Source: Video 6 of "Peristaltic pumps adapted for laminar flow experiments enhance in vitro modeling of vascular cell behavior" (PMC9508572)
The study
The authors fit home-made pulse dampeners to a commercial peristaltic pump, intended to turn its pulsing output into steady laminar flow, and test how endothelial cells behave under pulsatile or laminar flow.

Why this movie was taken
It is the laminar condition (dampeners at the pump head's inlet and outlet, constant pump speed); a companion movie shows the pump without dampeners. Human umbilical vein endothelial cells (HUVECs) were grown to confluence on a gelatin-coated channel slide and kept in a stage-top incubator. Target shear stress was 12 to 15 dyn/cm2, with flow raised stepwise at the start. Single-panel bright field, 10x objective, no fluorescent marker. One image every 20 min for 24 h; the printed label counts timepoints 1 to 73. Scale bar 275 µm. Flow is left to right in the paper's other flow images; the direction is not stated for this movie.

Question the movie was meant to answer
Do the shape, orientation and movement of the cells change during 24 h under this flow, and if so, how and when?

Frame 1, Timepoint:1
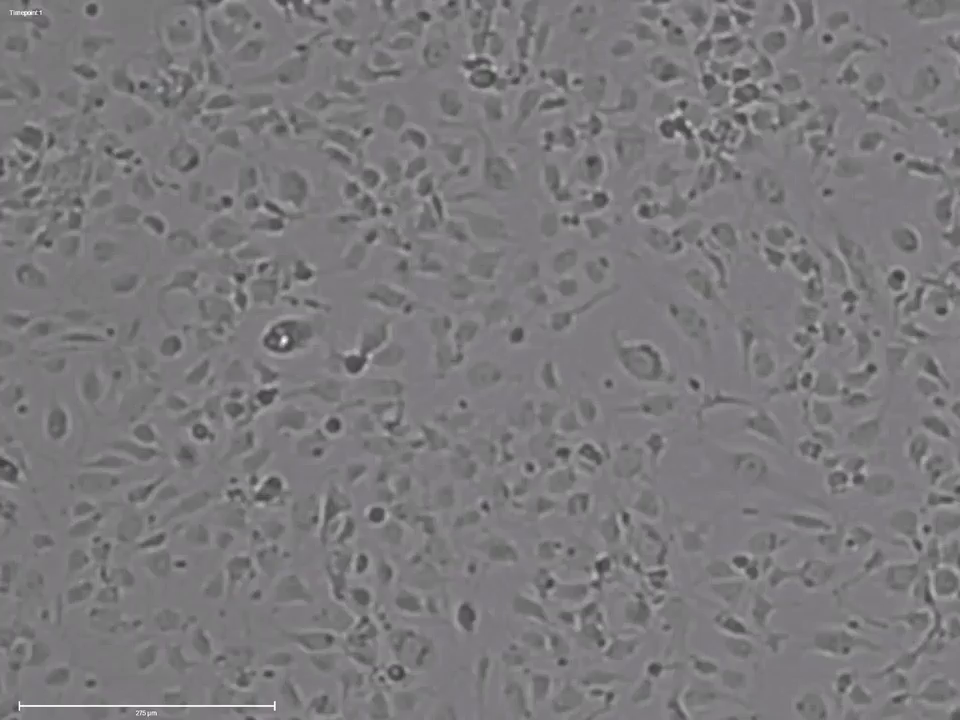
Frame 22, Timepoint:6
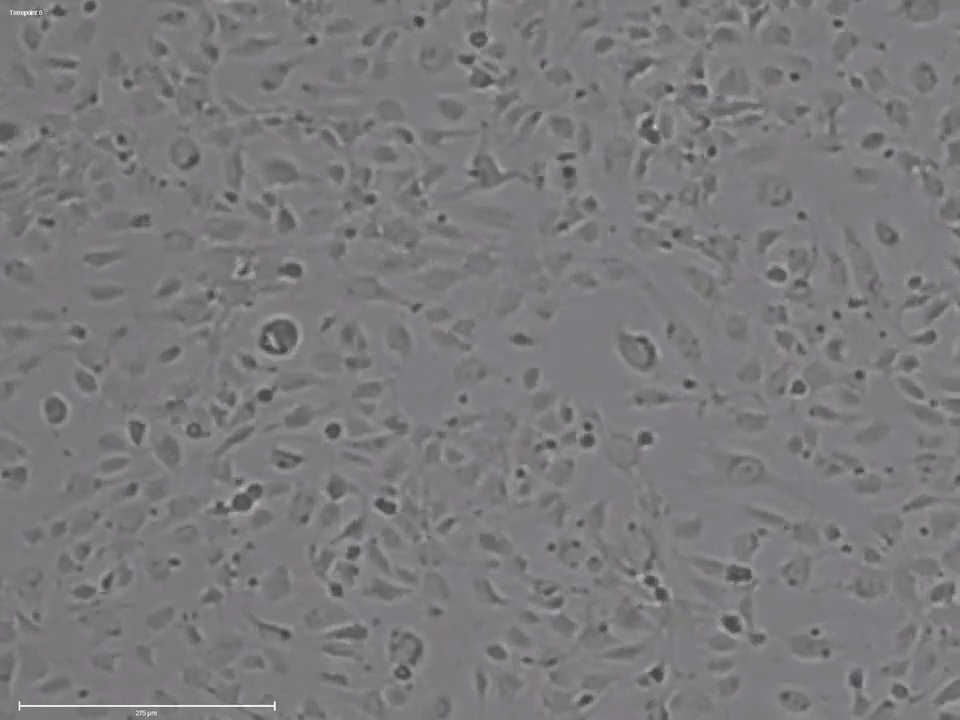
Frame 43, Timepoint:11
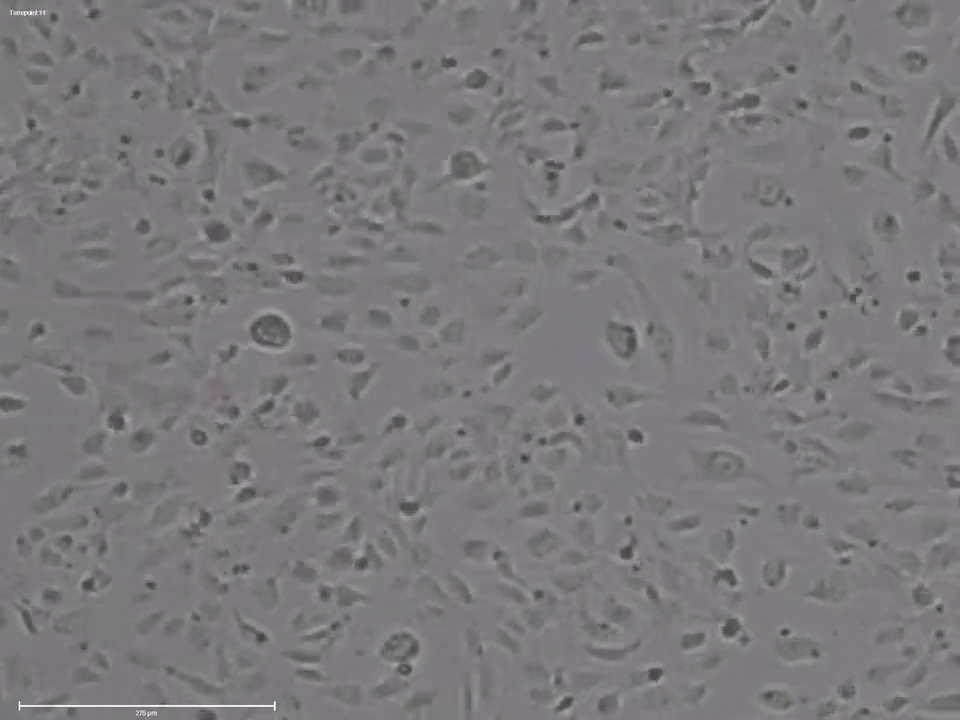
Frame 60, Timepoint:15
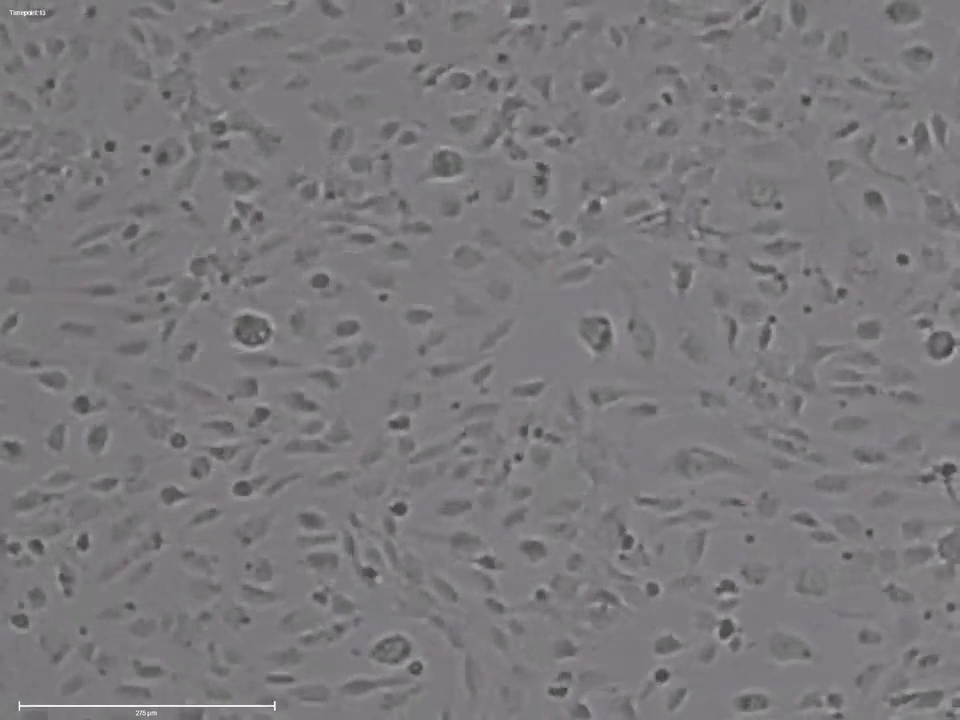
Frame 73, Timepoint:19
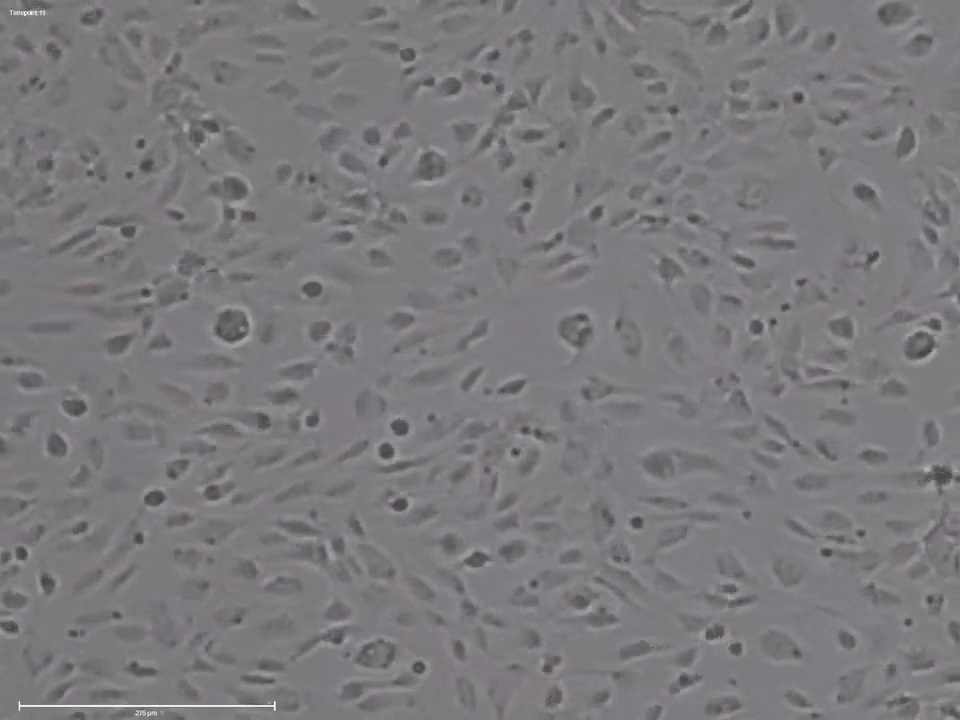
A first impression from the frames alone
Shared leftward crawling is established hours before the cells align. Seen: a leftward bias appears within the first hour and reaches its full pace (typically 16 µm per hour) by about 5-6 h. The main turn and lengthening comes at about 7-12 h and continues to 24 h. The earlier notes also report leftward travel without alignment in the companion pulsatile movie. Established: confluent HUVECs can polarise against flow at similar shear, and alignment usually takes many hours. Inference: front-rear polarity and axial alignment may be separable responses, with pulsation blocking mainly alignment. The reverse causal link is also possible: sustained crawling with slow rear release may itself draw cells out along their path, so that part of the 'flow alignment' follows from migration.

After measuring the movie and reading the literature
Shared crawling peaks before cells fully align
In one movie of vessel-lining cells under steady flow, shared crawling to the left (probably upstream) reached full speed about 5 hours in, when the cells were under half as aligned as they would become; speed rose before alignment in 15 of 20 patches of the layer.

The question was whether this endothelial layer crawls together well before its cells turn along the flow, and whether crawling causes the turn. The decisive tests (static control, flow reversal, polarity label, blocked migration) cannot be run on these movies, so cause stays inferred.

The crawling is real. A matcher that recovered planted shifts shows leftward speed rising from about 4 µm/h in the first hour to 16 µm/h at 5-6 h, then holding. Stage drift is a poor account: speeds vary widely, some cells stay put or go right, and vertical movement averages near zero, though no fixed mark was found. Particles in the short movies travel left to right and the authors say these cells move against flow, so left is very probably upstream.

The timing claim needs softening. Orientation does not wait: its order parameter goes from 0.03 to 0.31 in the first four hours, and a segmentation-free measure agrees. Yet when speed reaches its plateau, orientation is at about 45% of its final value and aspect ratio has barely changed. Half-rises are 3.3 h for speed, 8.0 h for orientation and 12.3 h for elongation; the first lag is 4.7 h, CI 1.3-6.0. Speed led in 15 of 20 tiles. Of 36 cells with both onsets, 21 moved first, 11 aligned first and 4 tied, which is not significant: an average order, not a rule for single cells.

Movement and axis are partly separable. At tp13-24, 53 tracks lying across the flow went left as fast as 155 lying along it. Under pulsatile flow, all 20 tiles travelled left by the last 8 h although 15 of 20 lay more across than along. Against full independence, parallel cells were faster in the first two hours and much faster late in the pulsatile movie, 19 against 8 µm/h. A growing vertical component there leaves drift open.

That crawling alone draws cells into alignment is disfavoured: pulsatile cells crawl for hours without aligning overall, and a cell's speed does not predict its later alignment or length, though that null's power is untested and one tile correlation (rho 0.49) points the other way.

The source paper shows the end states in Fig. 3 and its text; I found no time course or order. The biology is largely known: at similar shear, PMC9165505 found upstream polarity in 2-4 h, alignment in 6-8 h, and the two separable. What is left is a movement-based time course, and a hint from one movie that pulsation delays upstream travel without abolishing it.

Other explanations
1. Crawling itself draws cells into alignment. Against: earlier leftward speed did not predict later alignment (partial rho -0.10, 0.11, 0.03; n=125, 171, 335; p 0.26, 0.13, 0.58) or aspect ratio (rho 0.00, 0.11, 0.04); Video 5 cells crawled left for over 10 h with S staying negative overall. The power of this null was not tested with a planted effect. For: 20-tile correlation of early speed with later order, rho 0.49, p 0.03, uncorrected. Crawling looks not sufficient; a partial role stays open. About 0.1.

2. Alignment channels migration. Against: equal speeds of parallel and perpendicular tracks at tp13-24. For: parallel cells faster in the first 2 h and late in Video 5; weak late align-then-speed link (rho 0.15, p 0.007). A modulating effect is likely; as main driver of the early bias about 0.1.

3. Stage drift. Against: wide speed spread with some cells static or moving right, near-zero vertical drift, ramp to a plateau, different time course in Video 5. For: no fixed mark. Under 0.05 as the main cause in Video 6; more open in Video 5, where a vertical component grows to about 10 µm/h.

4. Passive push. Against: cells move opposite to the flow seen in Videos 3 and 4. Under 0.05 if direction is the same here.

5. One signal, different thresholds or slower integration by shape. Not excluded; it can coexist with the best explanation.

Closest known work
NEAREST, PMC9165505 (opened): human endothelial monolayers at 1.4 Pa, close to this shear. Upstream Golgi polarity in about 2-4 h; shape and alignment slower, plateau about 6-8 h; identical upstream polarity in parallel and perpendicular layers; alignment without polarity on gratings. Same: order, separability, perpendicular-yet-polarised state. Left as new: the order read from cell movement rather than Golgi, slower alignment (half-rise 8 h), and a pulsatile rather than high-shear unaligned state.

PMC7960671 (opened): polarity against flow and alignment can occur independently; 24 h end points.

PMC3798183 (opened): confluent HUVECs gradually polarise against flow at 7.2 dyn/cm2 and above.

PMC13731646 (opened): microvascular monolayers migrate collectively against flow promptly after onset, under shear gradients; it also says macrovascular cells migrate with the flow in such gradients, which differs from here.

PMC4895482 (abstract only): zebrafish endothelial cells mostly polarise within 4.5 h.

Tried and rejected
- A check failed (syntax error); replaced by per-cell matching. A check used whole pixels; replaced by sub-pixel in a check. A check split Video 5 into 90 images; corrected to 73 after a check.
- Substrate-fixed marks by shift-averaging and temporal medians: none found, not decisive.
- Per-cell speed as predictor of later alignment or elongation: null at three epochs in both movies, except one weak negative link with aspect ratio in Video 5 (rho -0.17, p 0.034). Power not tested.
- Align-then-speed: null early; weak late (rho 0.15, p 0.007). Early tile order did not predict later tile order (rho 0.09, p 0.71).
- Single-cell onset order: thresholds (5 µm/h; cos 2theta 0.5) were chosen once and not varied; 21 against 11 falls short of significance.
- Lag between S and speed in Video 5 is meaningless (CI -10 to +9.7 h).
- Not possible with these data: static control, bead-marked direction in this movie, flow reversal, polarity label, inhibitor.

